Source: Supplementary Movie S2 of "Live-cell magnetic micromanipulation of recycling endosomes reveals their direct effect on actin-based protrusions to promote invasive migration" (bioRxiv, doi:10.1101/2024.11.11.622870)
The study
The authors use a magnetic tip and injected magnetic nanoparticles to manipulate endosomes carrying Rab25, a recycling regulator, in living A2780 human ovarian cancer cells, and test what endosome position does to the cell.

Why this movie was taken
It tests endogenous Rab25 in cells on fibronectin-coated coverslips. Doxycycline-induced Rab25 carries mCherry and an anti-GFP nanobody (amber), so it can bind microinjected GFP-coated magnetic nanoparticles (GFP-MNPs, green). Lifeact-iRFP670 reports F-actin. Top row: brightfield with GFP-MNPs; GFP-MNPs; Rab25. Bottom row: brightfield with F-actin; merge (F-actin blue); F-actin (multicolour intensity scale). The dark shadow in brightfield is the magnetic tip. Labels give magnet and drug status; arrowheads were added by the authors. Cytochalasin D, an actin polymerisation inhibitor, is present from 68:00. Spinning-disk confocal; clock in min:s; frames shown every 30 s to 67:10, then every 12 s from 71:08 to 76:32. Scale bar 20 µm. The file opens with a title card.

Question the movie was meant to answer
With the magnet nearby, do the distributions of nanoparticles and Rab25, F-actin and the cell edge change, where and when, and does cytochalasin D make a difference?

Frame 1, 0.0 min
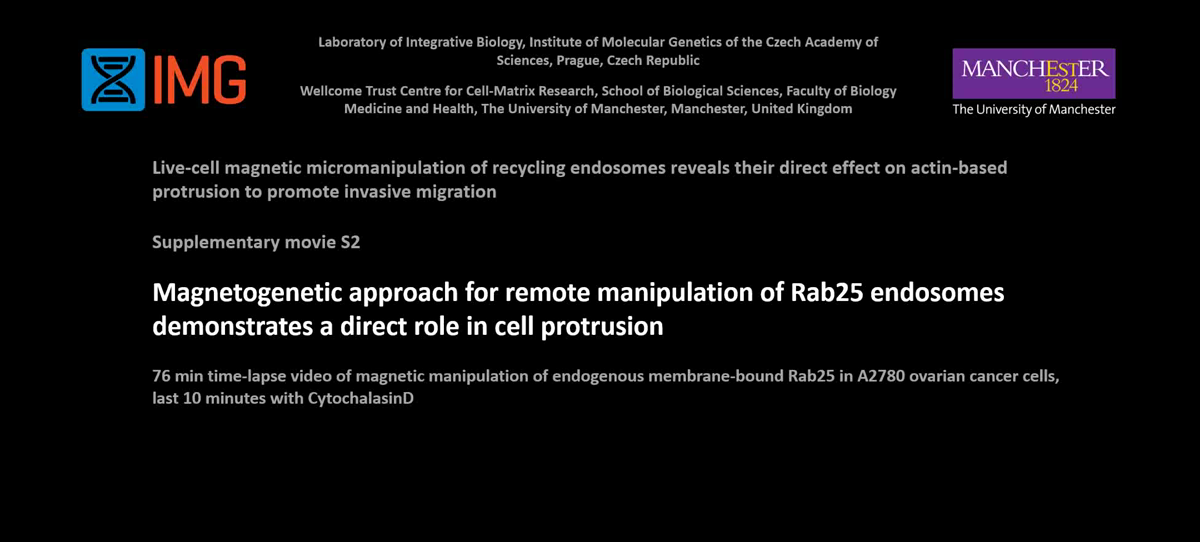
Rab25 is a small GTPase of the Rab11 family that, when GTP-bound, sits on recycling endosomes and helps return internalised cargo to the plasma membrane. In earlier work on A2780 cells, which have little Rab25 of their own, introduced Rab25 bound α5β1 integrin, the main fibronectin receptor, kept its recycling near the tips of protrusions and promoted invasion. Protrusion itself needs actin filaments to grow at their barbed ends against the membrane, usually through Rac- or RhoA-driven nucleators such as Arp2/3 and formins.

Normally motors on microtubules and actin position these endosomes, so it is hard to tell whether they cause protrusion or merely gather where it occurs. Here the nanobody on Rab25 couples its membranes to GFP-MNPs, letting the magnet set their position. If they act locally, F-actin should build up and the edge advance after Rab25 arrives on the magnet side. Cytochalasin D, which caps barbed ends, then tests whether any such response needs actin polymerisation.

No cell is visible yet: the frame is a title card, so the starting state of Rab25, F-actin and the cell edge is unknown. Its statement of a "direct role in cell protrusion" is the authors' conclusion, still to be checked against the cells.

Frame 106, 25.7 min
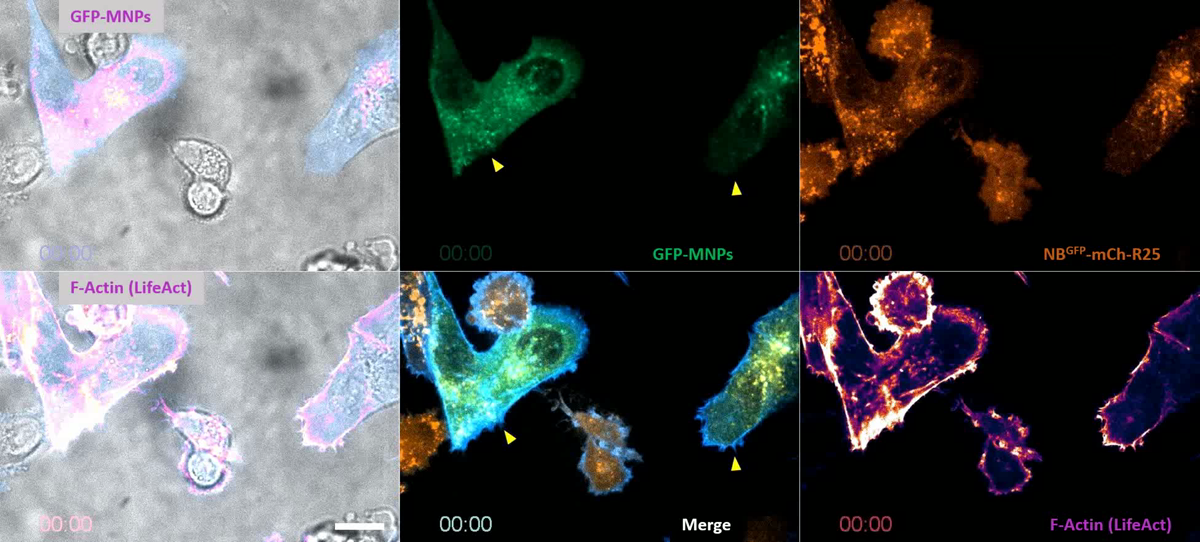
At clock 00:00, before any visible magnet, the cells show their own arrangement of Rab25 and actin. Two cells contain GFP-MNPs, as scattered puncta over a diffuse cytoplasmic haze. The haze largely spares the nuclei, probably because the particles are too big for nuclear pores. Many puncta overlap Rab25, consistent with nanobody capture, while the haze suggests that some particles remain unbound.

The two injected cells start differently. In the smaller one, Rab25 and particles cluster deep in the cell body and are sparse at the arrowed end, although F-actin already forms a spiky rim there. The larger cell has Rab25 more widely spread, and its arrowed margin and pointed corner are already rich in F-actin. Actin at these edges therefore did not need magnetic pulling, so only a further rise or advance after Rab25 arrives would count as a response. Neighbours with Rab25 and Lifeact but no detectable particles serve as internal controls.

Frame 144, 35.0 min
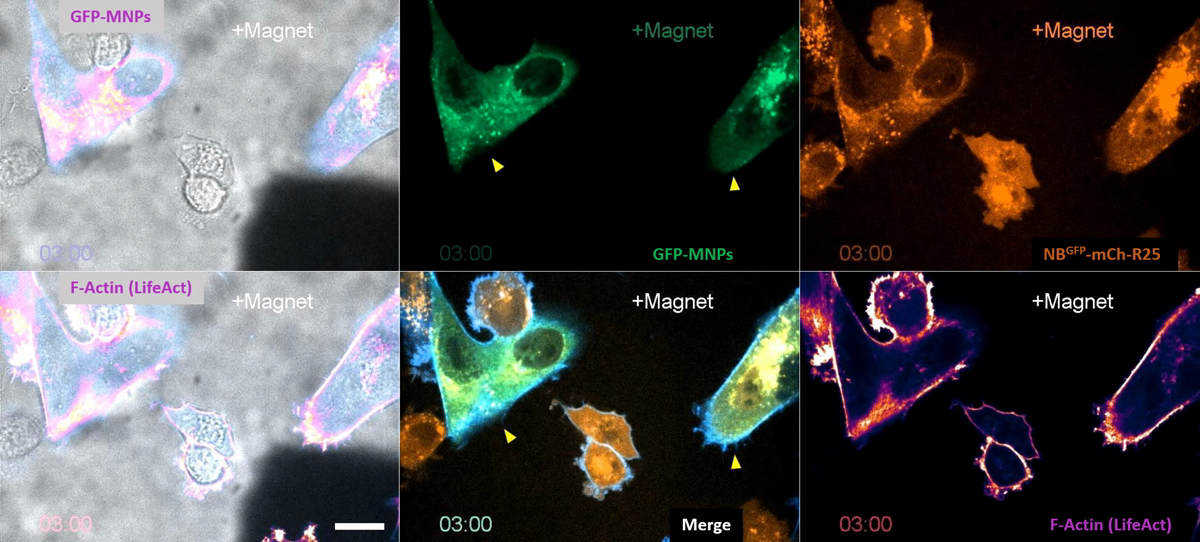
The magnet has reached the cells, but what changed before this is mainly the level being viewed. By 01:00, before the magnet label appears at 01:30 and the tip at 02:00, injected and particle-free cells alike go from patchy basal F-actin to smooth outlines, as expected if focus moved higher above the coverslip. By clock 03:00 the magnet sits just beyond the arrowed end of the smaller cell, so this cell should feel the strongest pull, because magnetic force falls steeply with distance.

Its brightest Rab25 and particle clusters remain deep in the cell body. The hazier Rab25 at its arrowed end is already stronger at 01:00, so it is not a response to the magnet. F-actin at that end looks thicker, and the larger cell shows less F-actin at its arrowed margin, but both changes also accompany the focus shift.

No edge advance or directed Rab25 movement can be separated from that shift yet. This frame is therefore best treated as the starting point for changes under the magnet at this higher level.

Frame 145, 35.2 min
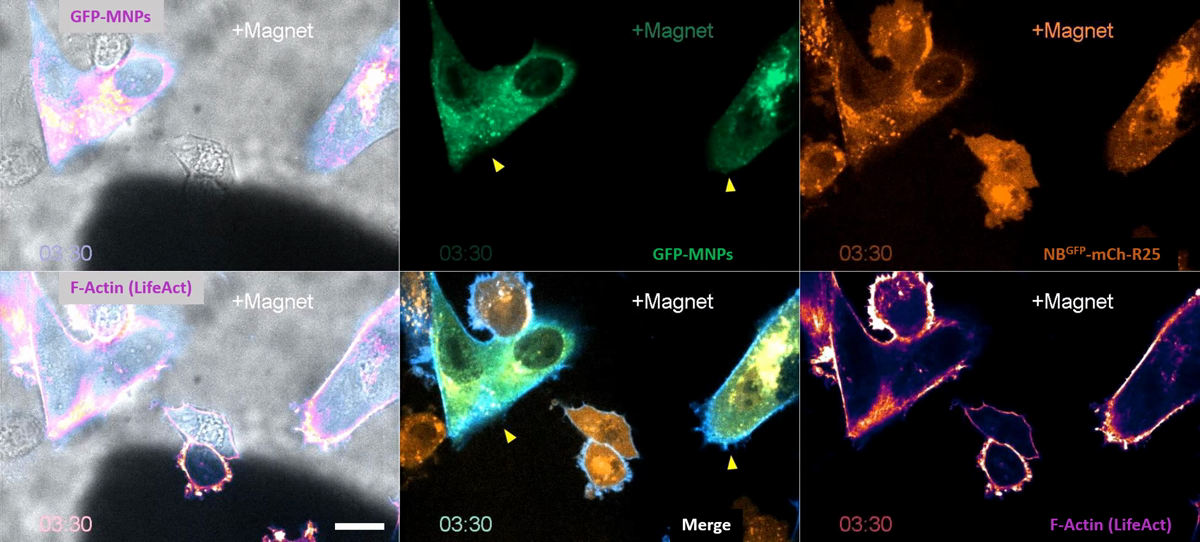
The cells have barely responded in these 30 s; what has changed is the pull acting on them. In projection the magnet now lies over the space between the two injected cells, with its shadow covering part of the particle-free pair. The larger cell's arrowed margin is therefore closer to the tip than before, while the smaller cell is no longer the clear favourite for the strongest force.

In both injected cells, the brightest Rab25 and GFP-MNP clusters stay deep in the cell body, so captured endosomes have not visibly followed the shift. The smaller cell keeps its F-actin-rich, spiky end, with slight rearrangement of the spikes but no net advance, as expected from ordinary filament turnover.

The particle-free pair is now a better control: it has Rab25 but no detectable particles, and neither its outline nor its F-actin has clearly changed with the tip so near. That argues against a rapid general effect of the magnet itself, though 30 s is short.

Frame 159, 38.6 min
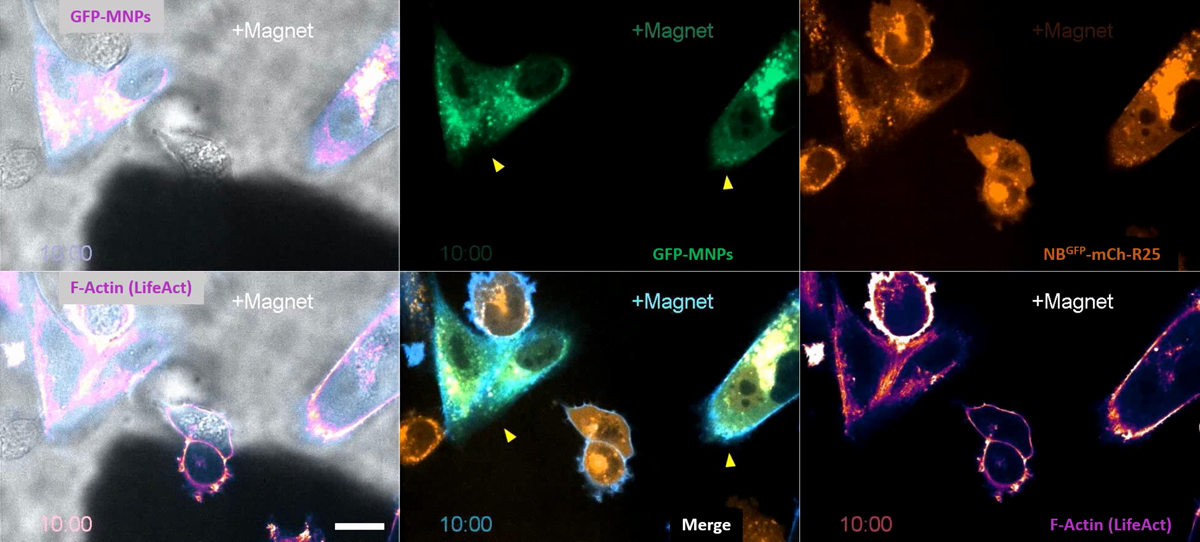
The cells probably hold their adherent edges while the view rises further from the coverslip, so little of the apparent actin remodelling can be credited to the magnet. In the larger cell's pointed corner, F-actin, GFP-MNPs and Rab25 fade together and steadily from 03:30 to 10:00, the particle-free neighbour beside it loses its fibres, and the nuclei sharpen as dark voids. A shared loss across markers and cells fits a drifting focal plane better than disassembly of actin. The smaller cell's spikes give way to a blurred fringe by about 06:00, as an adherent rim would look from above.

The magnet stays close to the particle-free pair, between the injected cells, for these six minutes. Rab25 and GFP-MNP puncta occur near both margins, but most remain deeper; because the basal layer is out of view, gathering there could be missed.

The particle-free pair keeps its outline, arguing against a general magnet effect. The particle-free rounded neighbour does move, closing the gap between itself and the larger cell, so contacts and shape can change without particles.

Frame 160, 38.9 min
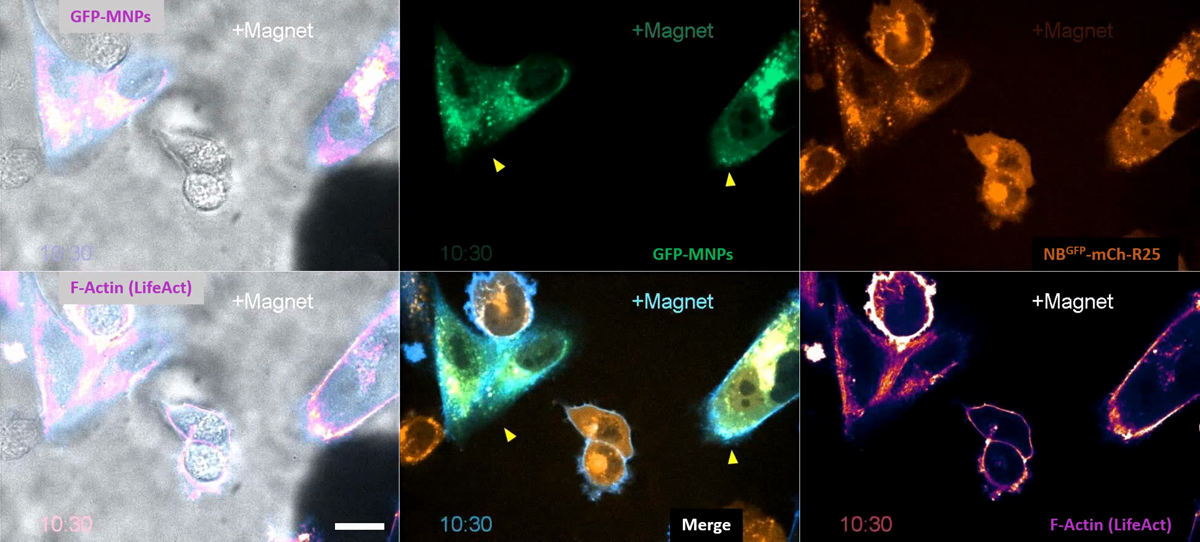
The cells have barely responded in these 30 s, but the pull on them has changed again. The magnet now sits just beyond the arrowed end of the smaller cell and well away from the larger one, so captured endosomes in the smaller cell should feel much the stronger force.

Its brightest Rab25 and GFP-MNP clusters remain behind the nucleus, with only scattered puncta near the leading rim. The nucleus fills much of the narrow cell at this level and probably obstructs large clusters, leaving small vesicles and unbound particles freer to pass. F-actin looks slightly denser at the part of the rim nearest the tip, but by no more than ordinary turnover could produce, and the blurred fringe beyond it has not clearly advanced.

The larger cell keeps its internal bundle and dim margin, still seen from above its adherent surface. The particle-free pair keeps its outline now that the tip has left.

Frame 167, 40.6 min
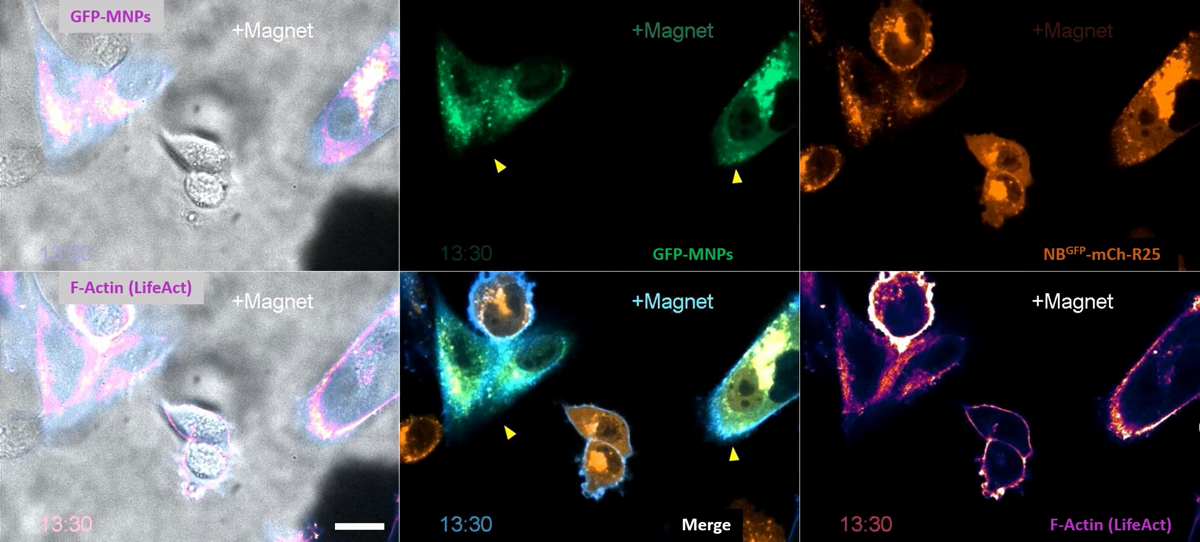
The cells show no directed response at this level, even though the magnet still pulls nearby. The tip backs off slightly from the smaller cell by 11:00 and then stays almost put. In that cell, F-actin along the front rim changes only modestly and the rim stays in place, while its large Rab25 and GFP-MNP clusters remain behind the nucleus with no clear build-up at the front.

In the larger cell the pointed corner keeps losing F-actin and GFP-MNPs together, so the focal plane is probably still drifting upward and the adherent layer, where protrusion would occur, is hidden. Rab25 dims abruptly around 11:30 in particle-free cells too, as the background also drops, so that is an imaging change rather than lost endosomes.

The particle-free rounded neighbour shows more F-actin where it presses against the larger cell. Part of this may be focus, but the contact could affect the larger cell mechanically and is independent of particles.

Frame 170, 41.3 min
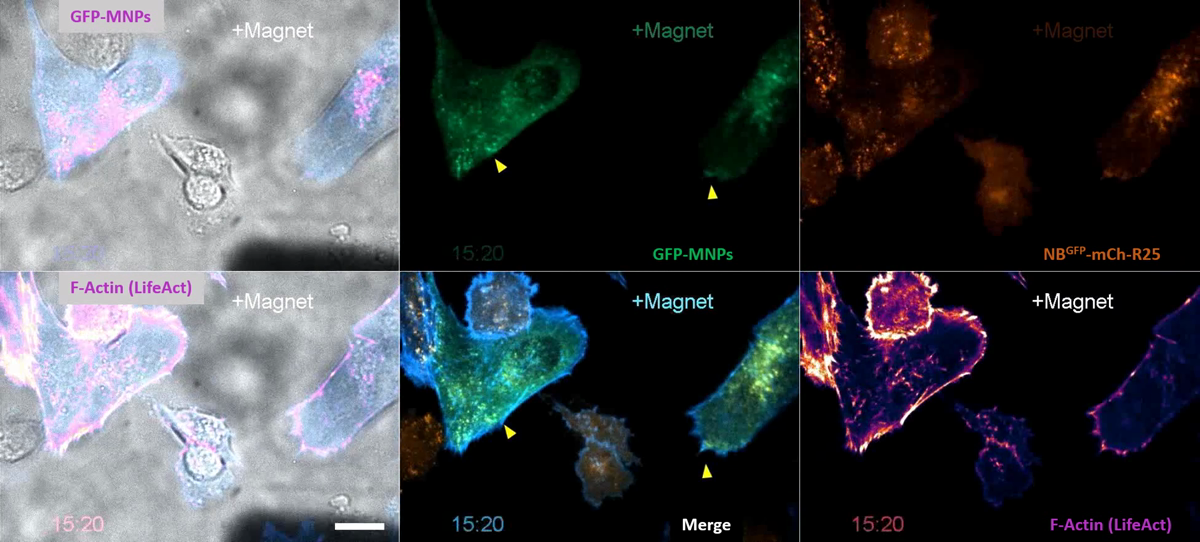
Seen again at the coverslip by 14:20, the injected cells now have captured material at their magnet-facing margins that was not there at 00:00. In the larger cell, GFP-MNPs line the arrowed edge by 14:50, about twice as concentrated there relative to the interior as at 00:00, with a smaller gain in Rab25. In the smaller cell, a small focus of GFP-MNPs and Rab25 sits at the arrowed tip, although the main clusters stay deeper. Steady pulling of small vesicles and unbound particles during the hidden minutes would explain this.

The edges have also moved slightly. Compared with 00:00 at the same level, the larger cell's arrowed edge stands about 2 µm further out, and the smaller cell's front is wider by about 2 µm on each flank and about 1 µm further forward. This fits local actin-driven protrusion, but when it happened is unknown, and the particle-free pair's outline shifts in places too.

The abrupt return of spread margins and fibres in every cell is a focus change. The rise in F-actin by 14:50 also occurs in the particle-free pair, so it is not specific. The magnet leaves view at 14:50 and returns by 15:20, without visible effect on either rim.

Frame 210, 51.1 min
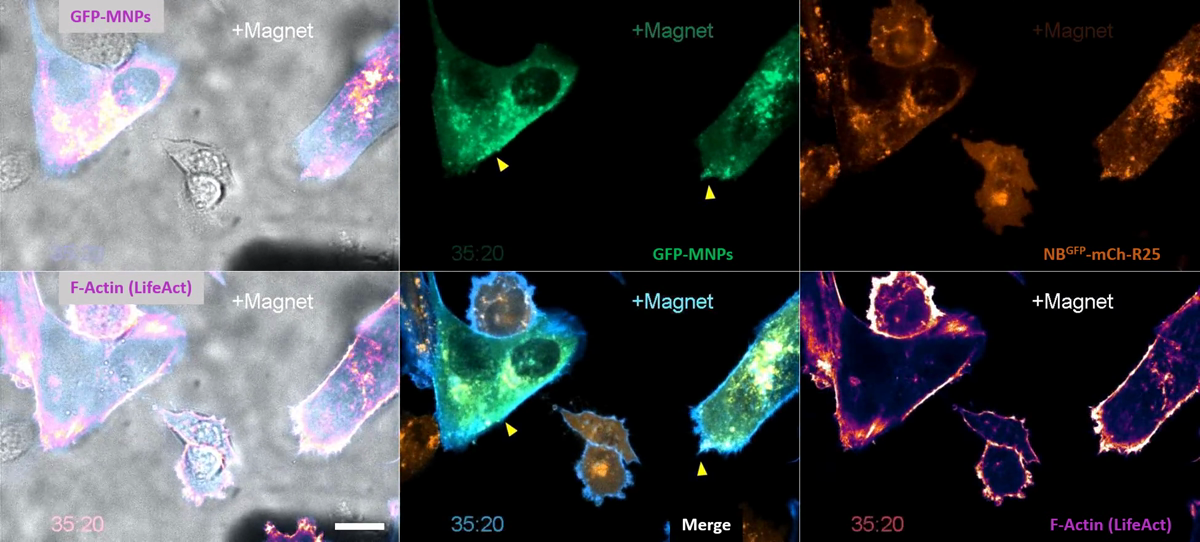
Both injected cells keep gathering captured material on the magnet side. In the smaller cell, the GFP-MNP and Rab25 focus at the arrowed corner brightens steadily to about 27:00, and by 18:50 a thin band also lines the rim; puncta then fill more of the leading end, while the largest clusters stay deep. In the larger cell, GFP-MNPs thicken along the arrowed margin, with less Rab25. This fits steady pulling of small, mobile vesicles and unbound particles.

F-actin at the smaller cell's rim rises together with Rab25, from 15:20 until about 30:20, then levels off. All signals brighten in this period, but the particle-free pair gains only about 1.9-fold in F-actin and Rab25, against about 2.5-fold and 3.2-fold at this front. The excess fits Rab25-driven actin assembly, yet arrival and actin growth cannot be ordered in time.

The smaller cell's front creeps outward by less than 1 µm to 25:20 and then stops. The larger cell's arrowed edge holds, then draws back by under 1 µm by 35:20. As its basal actin spots fade and its nucleus sharpens, focus has probably drifted upward again.

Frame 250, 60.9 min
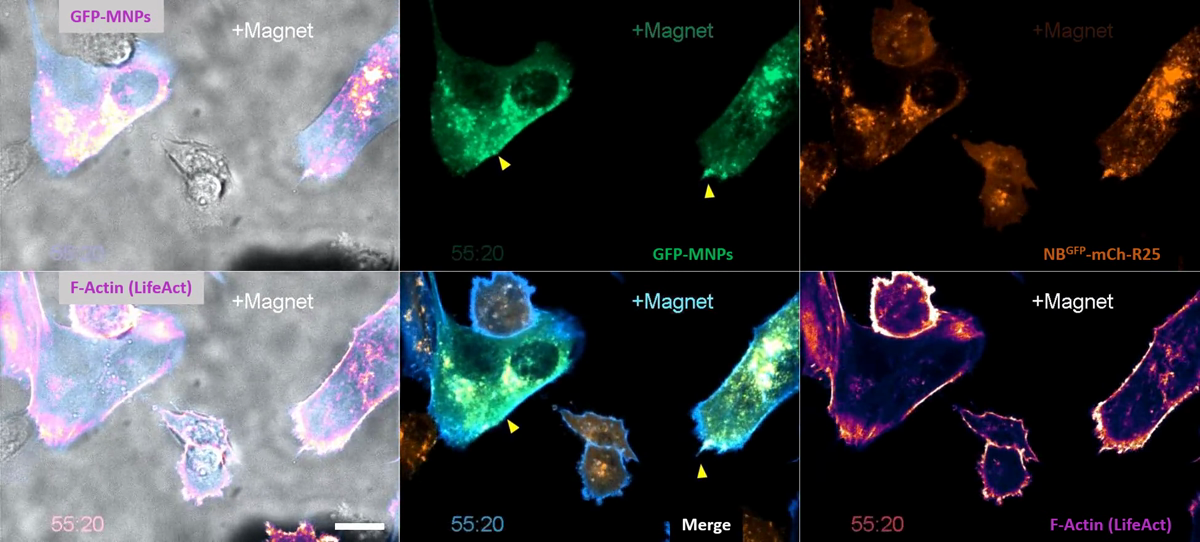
The smaller cell keeps its captured Rab25 membranes at the front without pushing further. Its corner focus, where GFP-MNPs, Rab25 and F-actin already overlap, dims around 40:00 and recovers by 48:50, with no later gain to 55:20. The larger cell's signals waver over the same minutes, so a focus excursion explains this better than vesicles leaving and returning. Sustained pulling probably traps mobile vesicles against the dense cortical actin, while the largest clusters stay deep. F-actin spikes along the rim reshape, but the corner ends about where it began, as if polymerisation is offset by retraction or rearward flow.

In the larger cell, GFP-MNPs remain strongly concentrated along the arrowed margin, which does not advance. F-actin at its pointed corner looks more fibrous and Rab25 puncta nearby sharpen from 48:50; fibres also sharpen in the particle-free neighbour, so focus closer to the coverslip probably contributes.

That neighbour carries a bright F-actin protrusion that is strongest near 41:50 and gone by 46:20. Focus may affect its brightness, but it shows that local actin structures can appear and fade without particles.

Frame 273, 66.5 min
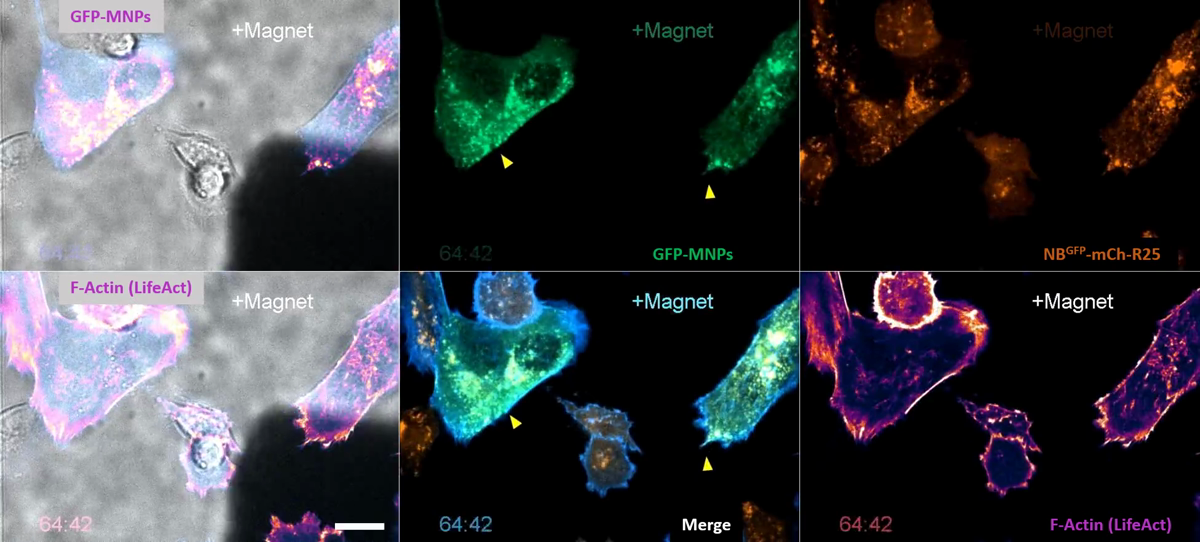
The smaller cell holds Rab25 membranes at its front, but the edge does not move further forward. From 55:20 to 62:20, the overlap of GFP-MNPs, Rab25 and F-actin at its arrowed corner persists while the spikes only flicker, as expected if filament growth is balanced by retraction or rearward flow. The larger cell likewise keeps GFP-MNPs along its arrowed margin without advancing.

By 63:54 the magnet has left the view, and all three markers fall together in the smaller cell and Rab25 and F-actin fall in the particle-free pair. Meanwhile, short F-actin fibres sharpen in the larger cell. A focus shift, probably tilted and closer to the coverslip, explains this better than actin loss.

At 64:42 the tip lies over the smaller cell's front in projection, probably giving it a very strong pull. The corner focus remains, perhaps retained by cortical actin, but the rim is patchier than at 62:20, as it is in the particle-free pair. Its vivid look over the shadow is an overlay effect.

